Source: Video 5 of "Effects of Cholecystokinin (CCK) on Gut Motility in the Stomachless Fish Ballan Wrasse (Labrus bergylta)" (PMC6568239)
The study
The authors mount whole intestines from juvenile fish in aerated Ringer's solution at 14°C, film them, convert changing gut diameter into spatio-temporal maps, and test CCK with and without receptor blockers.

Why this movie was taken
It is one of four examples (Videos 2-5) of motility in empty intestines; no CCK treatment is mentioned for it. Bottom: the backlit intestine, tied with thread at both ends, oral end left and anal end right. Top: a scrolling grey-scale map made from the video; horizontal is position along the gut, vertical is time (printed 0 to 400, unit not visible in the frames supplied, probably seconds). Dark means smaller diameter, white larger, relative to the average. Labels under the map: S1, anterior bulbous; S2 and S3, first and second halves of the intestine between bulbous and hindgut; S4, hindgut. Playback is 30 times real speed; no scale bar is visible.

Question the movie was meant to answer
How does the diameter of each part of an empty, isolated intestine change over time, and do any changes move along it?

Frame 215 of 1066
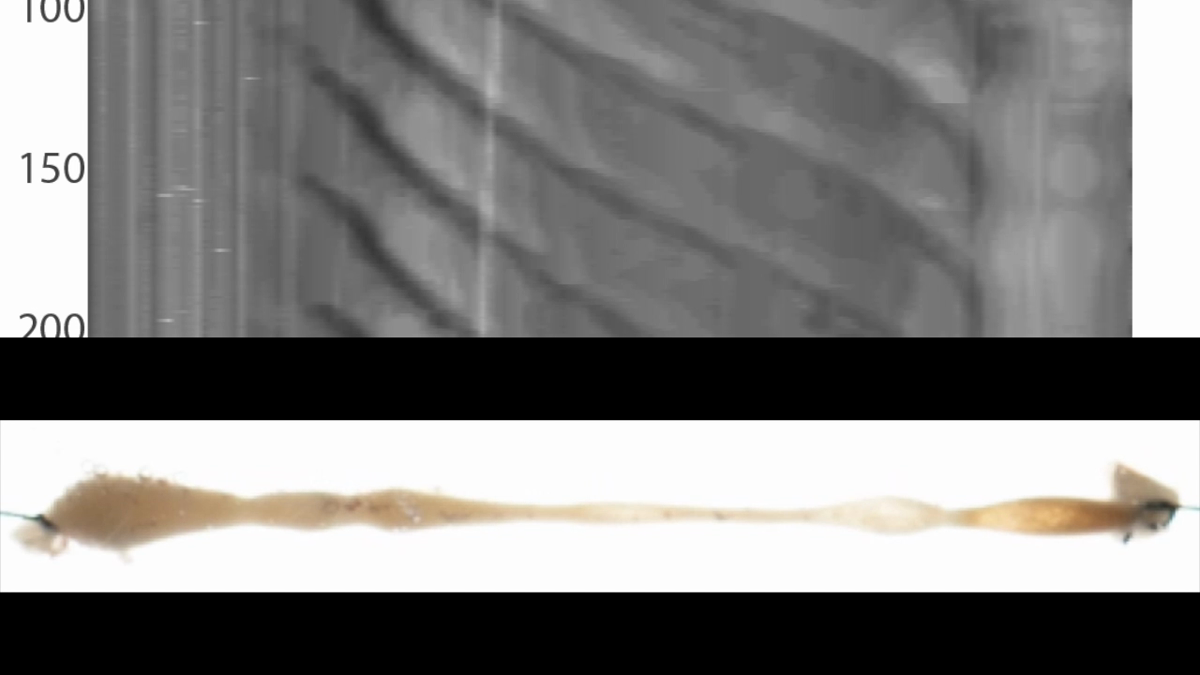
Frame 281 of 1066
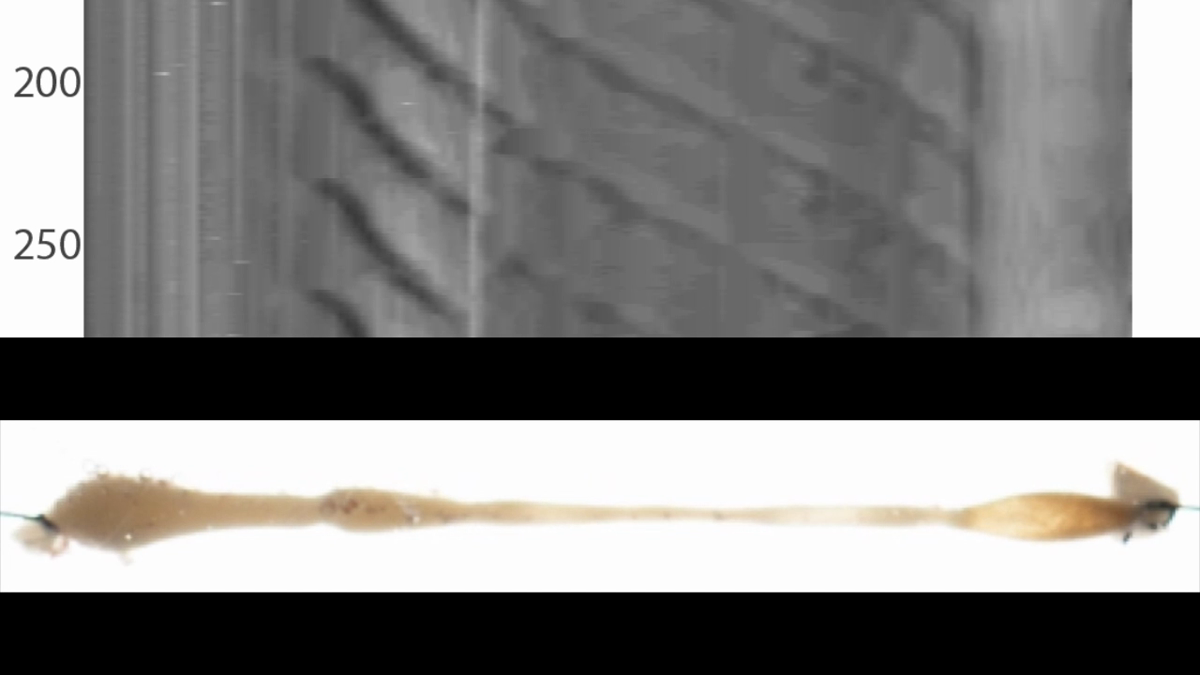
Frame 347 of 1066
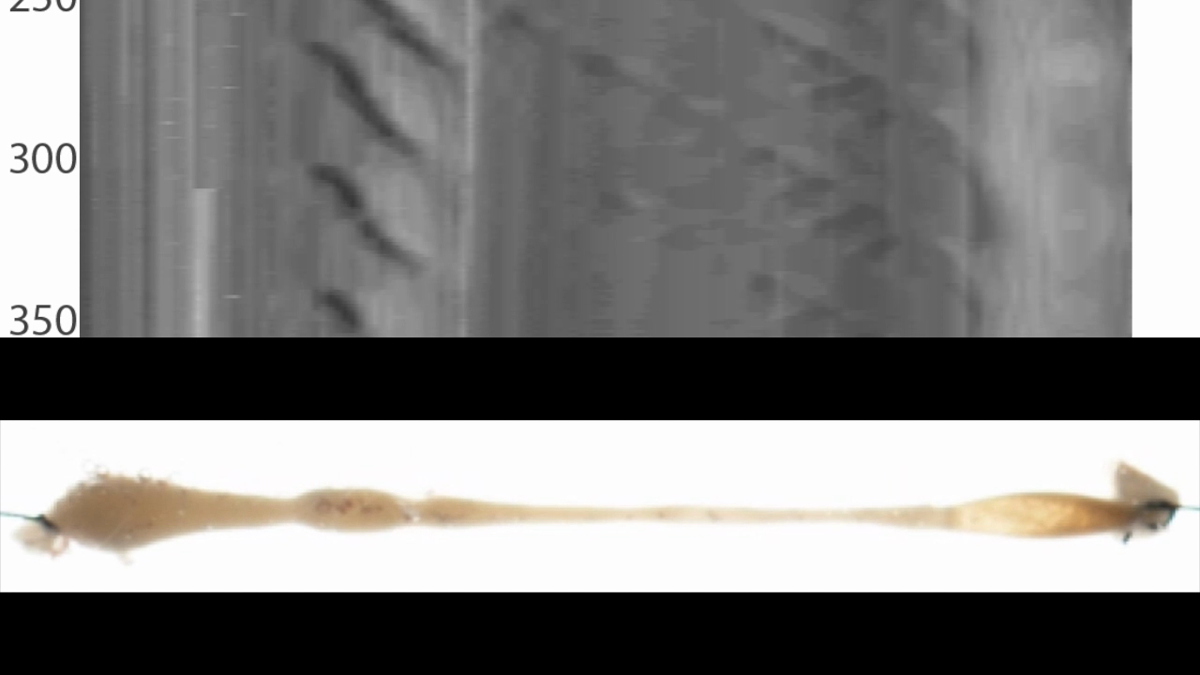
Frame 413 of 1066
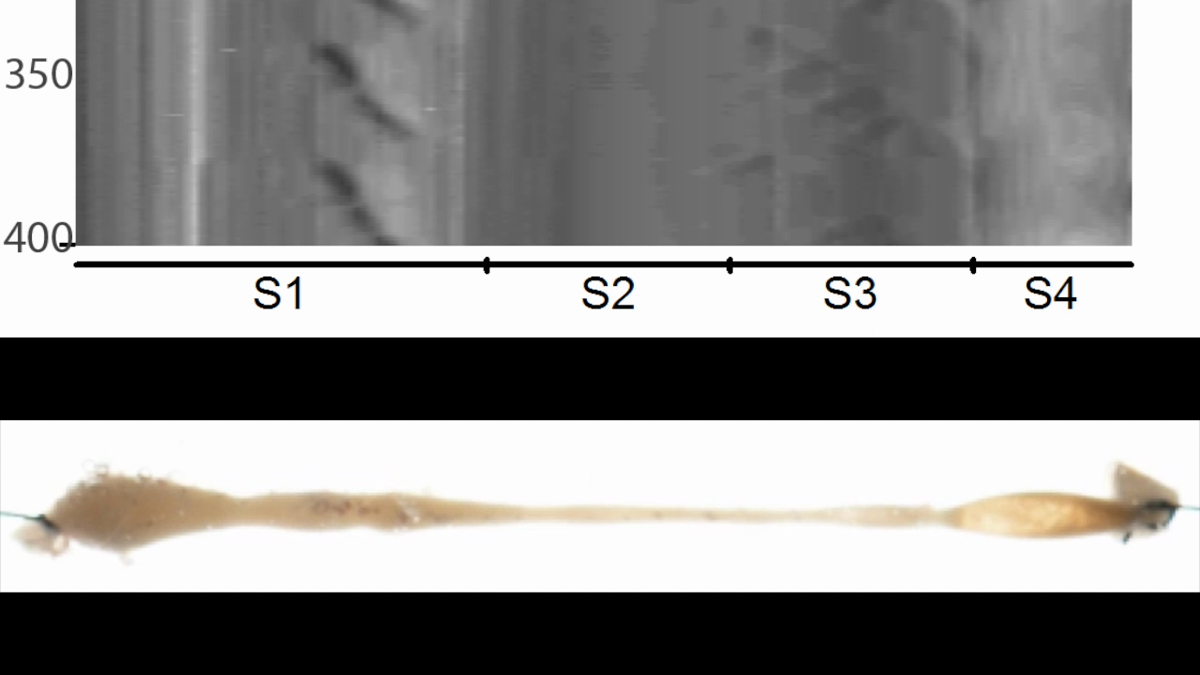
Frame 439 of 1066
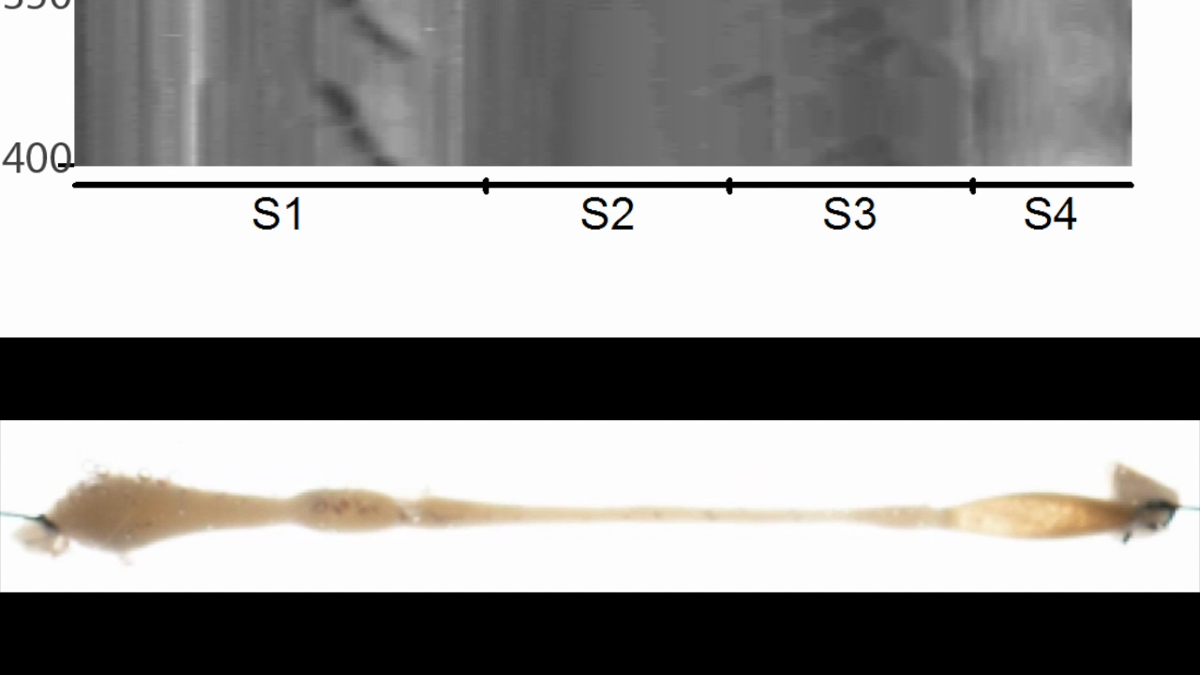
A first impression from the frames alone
The S1 rhythm persists while the point where visible contractions die out retreats orally. The map shows S1 bands starting every 36 to 37 units throughout. Earlier bands cross S2. From about 240 they falter at the S1-S2 border, and those begun after about 264 fade inside the proximal bulge. Initiation therefore separates from visible propagation, in steps over successive waves. Inference: coupling or enteric excitation may decline along S1, or lost stretch may make the distal contractions too shallow to detect. A pacemaker fault is unlikely because timing hardly changes.

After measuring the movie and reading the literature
Gut waves fade sooner while rhythm continues
In one isolated wrasse intestine, contractions keep starting about every 36 printed time units near the front, but the last waves become too shallow to see before they leave the front segment; part of this is real weakening and part is an emptied, thin gut measured too coarsely.

A gut wave has a timing part and a squeeze that can be seen. In this one wrasse intestine they come apart. Eleven of eleven S1 contractions start on time, 35-39.5 printed units apart. Their depth at origin holds fairly well, falling from 11 to 8 pixels. But the last four measurable waves (232, 267, 304, 342) fade at or before the S1/S2 border, while the first five cross it and wave 196 crosses faintly. The first reader's observation stands.

The cause cannot be tested here. The gut film covers only map time 0 to about 198 and then freezes, and there is no pressure, electrical, calcium or refilling record.

Two things are seen. First, the bulge really weakens: at x=0.34 depth falls from about 11-13 pixels to 1 in a gut 45 pixels wide, far more than the map's step. Second, S2 and S3 were already emptying before the failure. Relaxed diameter sinks towards a nearly constant contracted floor, and the map there moves in steps of about a tenth of the diameter, so a small further loss hides a wave. This is not the whole story for S2. Mid S2 ends flat above its old troughs, and absorbance amplitude also falls at x=0.38-0.46, so some true weakening reaches S2.

Does timing still reach the far end? The S3/S4 border keeps dipping every 37-40 units (p=0.0005). Lags fitted on earlier waves predict wave 232 at 6 of 6 distal positions and wave 267 at 2 of 3. Yet chance hits are 0.35-0.58 each, S3 has extra dips, a stricter threshold loses two positions, wave 304 is missed throughout testable S2, and x=0.42-0.46 shows none. Fig. 8E, from a CCK-treated gut, shows that S3 banding can outlast S1 banding, so S3 may run alone. I cannot tell the two apart.

I favour a mixed cause, real weakening plus emptying below the map's resolution (60%). A moving coupling block remains at 25%. Stretch dependence is inference.

The source paper plots this map in Supplementary Figure 1, which could not be opened; the text read does not describe the change. The nearest opened paper, PMC7877642, reports that S1 contraction frequency falls after emptying. New here is only the steady frequency with shrinking reach. Of two testable companion movies neither repeats it; Video 2 has a similar S1 rhythm without retreat. One gut, a new case of a known kind.

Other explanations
1. Conduction or coupling block moving orally, with S3 on its own rhythm (about 25%). For: no late rhythm in mid S2 (p=0.88); no dips at x=0.42-0.46; extra S3 dips beyond one per wave; S3 interval about 38.6 against 36.5 in S1; and Fig. 8E, a CCK-treated gut, shows S3 banding persisting after S1 banding fades, so S3 can run alone. Against: the interval mismatch exists while waves were visibly continuous; wave 232 falls where predicted at 6 of 6 distal positions, though a drifting S3 rhythm of similar period would too.
2. Isovolumetric contraction of the bulge on trapped fluid (about 10%). For: relaxed diameter at x=0.28-0.30 rises while S2 narrows; such contraction is invisible in diameter maps. Against: at x=0.34-0.36 relaxed diameter falls. No pressure record.
3. Display and quantisation alone (under 5%). For: 10% steps in S2. Against: bulge loss spans many steps.
4. Run-down of the preparation: may underlie the best explanation or rival 1. Origin depth falls 11.0 to 8.0 px, so mild run-down is not excluded.
5. Failure of S1 initiation: excluded, 11 of 11 on time.

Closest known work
Nearest opened: PMC7877642 (opened, passages), same species and lab. Contraction frequency in S1 fell for all three types after the bolus left it. Same: emptying accompanies changed motility. Different, and left as new: here initiation frequency is constant while visible reach shortens over four waves within minutes, in one gut.
PMC6568239 (opened): the source; same recording, event not described in the text read.
PMC3622892 (opened, passages): occluded gut can contract isometrically without diameter change; gastric slow waves need neural input to give effective propulsive contractions. General principle, colon method, no retreat.
PMC5900429 (opened, passages): diameter maps cannot show a contraction that does not reduce diameter.
PMC3997013, PMC7817771, PMC2254420 (abstracts only): distension-driven peristalsis; myogenic contractions with neural clustering; contractions poorly represented in ST maps.

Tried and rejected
First stitching distorted the time axis; replaced. A check included label rows in the axis; corrected in a check. Free ridge tracks lost waves 267 and later; not used. Template stacks at mid S2 gave scattered offsets; treated as no detection. Cross-correlation lags between S3 positions aliased on the rhythm (lags of -50 to +47) and gave no usable direction early or late. My earlier statements that S3 shows exactly one dip per S1 wave, and that there are no extra cycles, were too strong: a check shows extra dips, so I withdraw them except at the border (3 dips after 280). Searches for a closer paper found none. Video 3's map has a block at rows 197-240 resembling a splice.

